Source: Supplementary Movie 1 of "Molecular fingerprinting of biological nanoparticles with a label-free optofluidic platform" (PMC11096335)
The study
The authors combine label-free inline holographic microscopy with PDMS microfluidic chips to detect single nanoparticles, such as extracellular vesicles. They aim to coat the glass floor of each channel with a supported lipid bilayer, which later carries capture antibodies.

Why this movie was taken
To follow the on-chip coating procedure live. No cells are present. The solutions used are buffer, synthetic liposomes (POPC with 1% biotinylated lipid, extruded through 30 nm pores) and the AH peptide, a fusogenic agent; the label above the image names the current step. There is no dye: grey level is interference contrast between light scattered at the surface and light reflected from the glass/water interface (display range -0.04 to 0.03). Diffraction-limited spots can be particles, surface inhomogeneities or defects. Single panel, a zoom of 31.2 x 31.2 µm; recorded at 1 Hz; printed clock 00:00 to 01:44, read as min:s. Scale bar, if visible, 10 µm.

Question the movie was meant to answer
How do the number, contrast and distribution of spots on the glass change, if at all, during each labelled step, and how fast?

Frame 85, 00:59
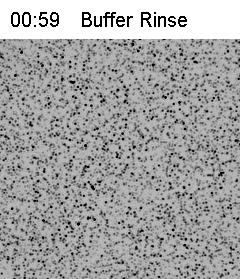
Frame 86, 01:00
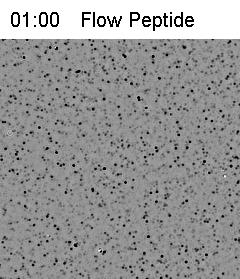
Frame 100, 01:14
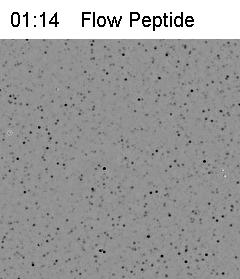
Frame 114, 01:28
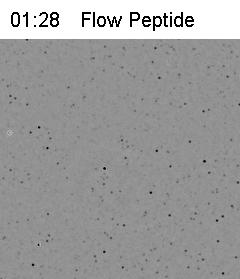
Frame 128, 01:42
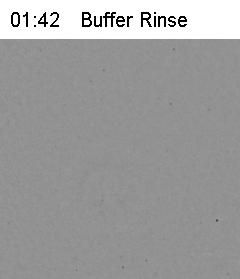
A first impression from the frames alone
Single particles invert contrast from bright or ringed to dark while AH flows. Frames: the left site is ringed at 01:00, still ringed with a bright centre around 01:22-01:25, has a dark centre inside the ring by 01:31, and is a compact, very dark spot by 01:37. At the bottom, a bright feature beside a dark spot (01:00-01:09) is an ordinary dark pair by 01:12-01:14. Established: in interferometric imaging, contrast sign depends on scattering phase, focus and height, and large particles can turn bright when pure scattering outweighs interference. Inference: these may be oversized or multilamellar liposomes that AH deflates or flattens over seconds to tens of seconds, passing through a contrast null, unlike the one- or two-frame loss of most vesicles. The notes mention the left site only as an aggregate changing or settling. If right, the contrast trajectory would report partial deflation of one particle.

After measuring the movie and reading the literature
One ringed spot flips from bright to dark
While a vesicle-bursting peptide flowed over the glass, one ringed bright spot out of seven to nine bright ones faded through grey to dark in about ten seconds, which a small change in height, size or neighbours could cause in this microscope, so it does not show that a vesicle deflated.

What is missing comes first. The particle is never seen before AH, because frames 85 and 86 do not register. There is no Milli-Q-only flow, focus stack or membrane label. The effect of AH, the mechanism and even the identity of the particle are therefore untested.

What is seen: one of seven to nine persistently bright sites turns cleanly from bright to dark. At the left edge a ringed spot has a restless bright core for 30 s, with a peak of +109 grey levels at frame 104 and a fall to +11 one frame later. It goes negative at 117, reaches about -110 by 121 and stays dark for the last frames before the rinse. The values are not clipped. Among 165 dark spots not chosen for stability, at most one darkens at the same steps, so a global focus or display change is unlikely.

The first reader's second case is different. A bright lobe and a dark lobe stand side by side from the start. The bright one collapses, the dark one recentres, and the object disappears at 109. That is rearrangement or loss within a pair.

Sign in this kind of microscope depends on height, size and focus. A rough shell-on-glass estimate gives reversals near 85-100 and 170-185 nm diameter, so shrinking, swelling or moving by tens of nanometres could each suffice. Several measurements count against simple deflation. AH was dissolved in Milli-Q water, which the authors say gives a hypotonic shock, with the hypertonic shock only at PBS. The largest drop, at 105, was reversed within two frames, so the final dark state of seven frames may be one more excursion. The change is spot-shaped and the core shifts by 45-86 nm, which also fits a companion joining or leaving. In favour of a whole-particle change, the surrounding ring weakens by about 35%. My preferred reading is movement or settling of an oversized, loosely held particle, at about one in three.

Movie 2, without AH, shows no lasting switch, but almost no bright sites qualify. It does have a lasting ring with a light centre and a dark disc that becomes a ring in a second, so ringed states do not need AH.

The paper pictures static bright and ringed liposomes (Fig. 2C), ringed particles (Supplementary Fig. 1) and ringed PDMS contaminants (Supplementary Fig. 3B). I found no description of a switch in time. Nearest is PMC12371884, where sign changes with focus. What remains new is a single unreplicated spontaneous switch, of low interest.

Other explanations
Exclusive shares, with the best explanation at 33%:
1. Partial deflation or flattening by AH (the first reader's idea), 17%. For: timing in the AH step; ring weakens by about 35%. Against: AH is in Milli-Q water, so the authors describe a hypotonic shock at this step and a hypertonic one only at PBS; AH prefers vesicles below 125-150 nm; an equally large drop at 105 reversed; 1 of 7-9 sites.
2. Hypotonic swelling through the second null, 8%. For: Milli-Q. Against: membranes tolerate little area strain (general knowledge); reversible dips.
3. A compact piece joins, or a bright companion leaves, within one diffraction-limited spot, 24%. For: the change image has the profile of an ordinary spot (1, 0.36, 0.05 against 1, 0.42, 0.04); the core moves 45-86 nm; the bottom site behaves like a pair. Against: no arriving spot seen at 1 Hz; the ring also changes.
4. A contaminant such as a PDMS oligomer particle, not a liposome, 10%. For: Supplementary Fig. 3B shows ringed dark spots on untreated chips in PBS alone. Against: this one goes with the vesicles at the rinse.
5. Global focus, reference, wrap or processing artefact, 8%. For: pixel-scale ripples suggest resampling or filtering. Against: 0-1 of 165 control spots follow the steps; unclipped; focus held to 10 nm.

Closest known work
Nearest opened: PMC12371884 (passages), same kind of reflection inline holography. Same: nanoparticle contrast oscillates between positive and negative with focus, differently for each particle type; EVs invert with illumination coherence. Differs: focus or coherence was changed on purpose. Left as new: only one spontaneous switch in time, at one particle, during an AH flow.
PMC11544927 (opened, passages): iSCAT signal follows axial position, ambiguous beyond about lambda/4; rings report height. Differs: diffusing gold.
PMC11096335 (source, opened): static bright and ringed liposomes and AH rupture; no trajectory.
PMC5521307 (title and opening only): extruded and sonicated vesicles for bilayer assembly.
Eight searches gave no title on single-liposome sign switching under AH; weak evidence of absence.

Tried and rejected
Global focus or reference change: 0-1 of 165 unselected control spots follow the steps. Earlier control of 84 jump-free spots: dropped as circular. Wrap or clipping at the left core: values pass through zero unclipped. Constant ring: withdrawn, it falls about 35%. Two-step one-way transition: not supported, a larger drop at 105 reversed. Tracing the site before AH: frames 85 and 86 do not register. No-AH part of this movie as control: unusable, 264-530 false bright sites and 1-2 accidental hits from the dense field; low-threshold Movie 2 scan gave 512. Frame 124 as a biological intermediate: it fits 0.50 x frame 123 + 0.43 x frame 125, consistent with averaging across the change.

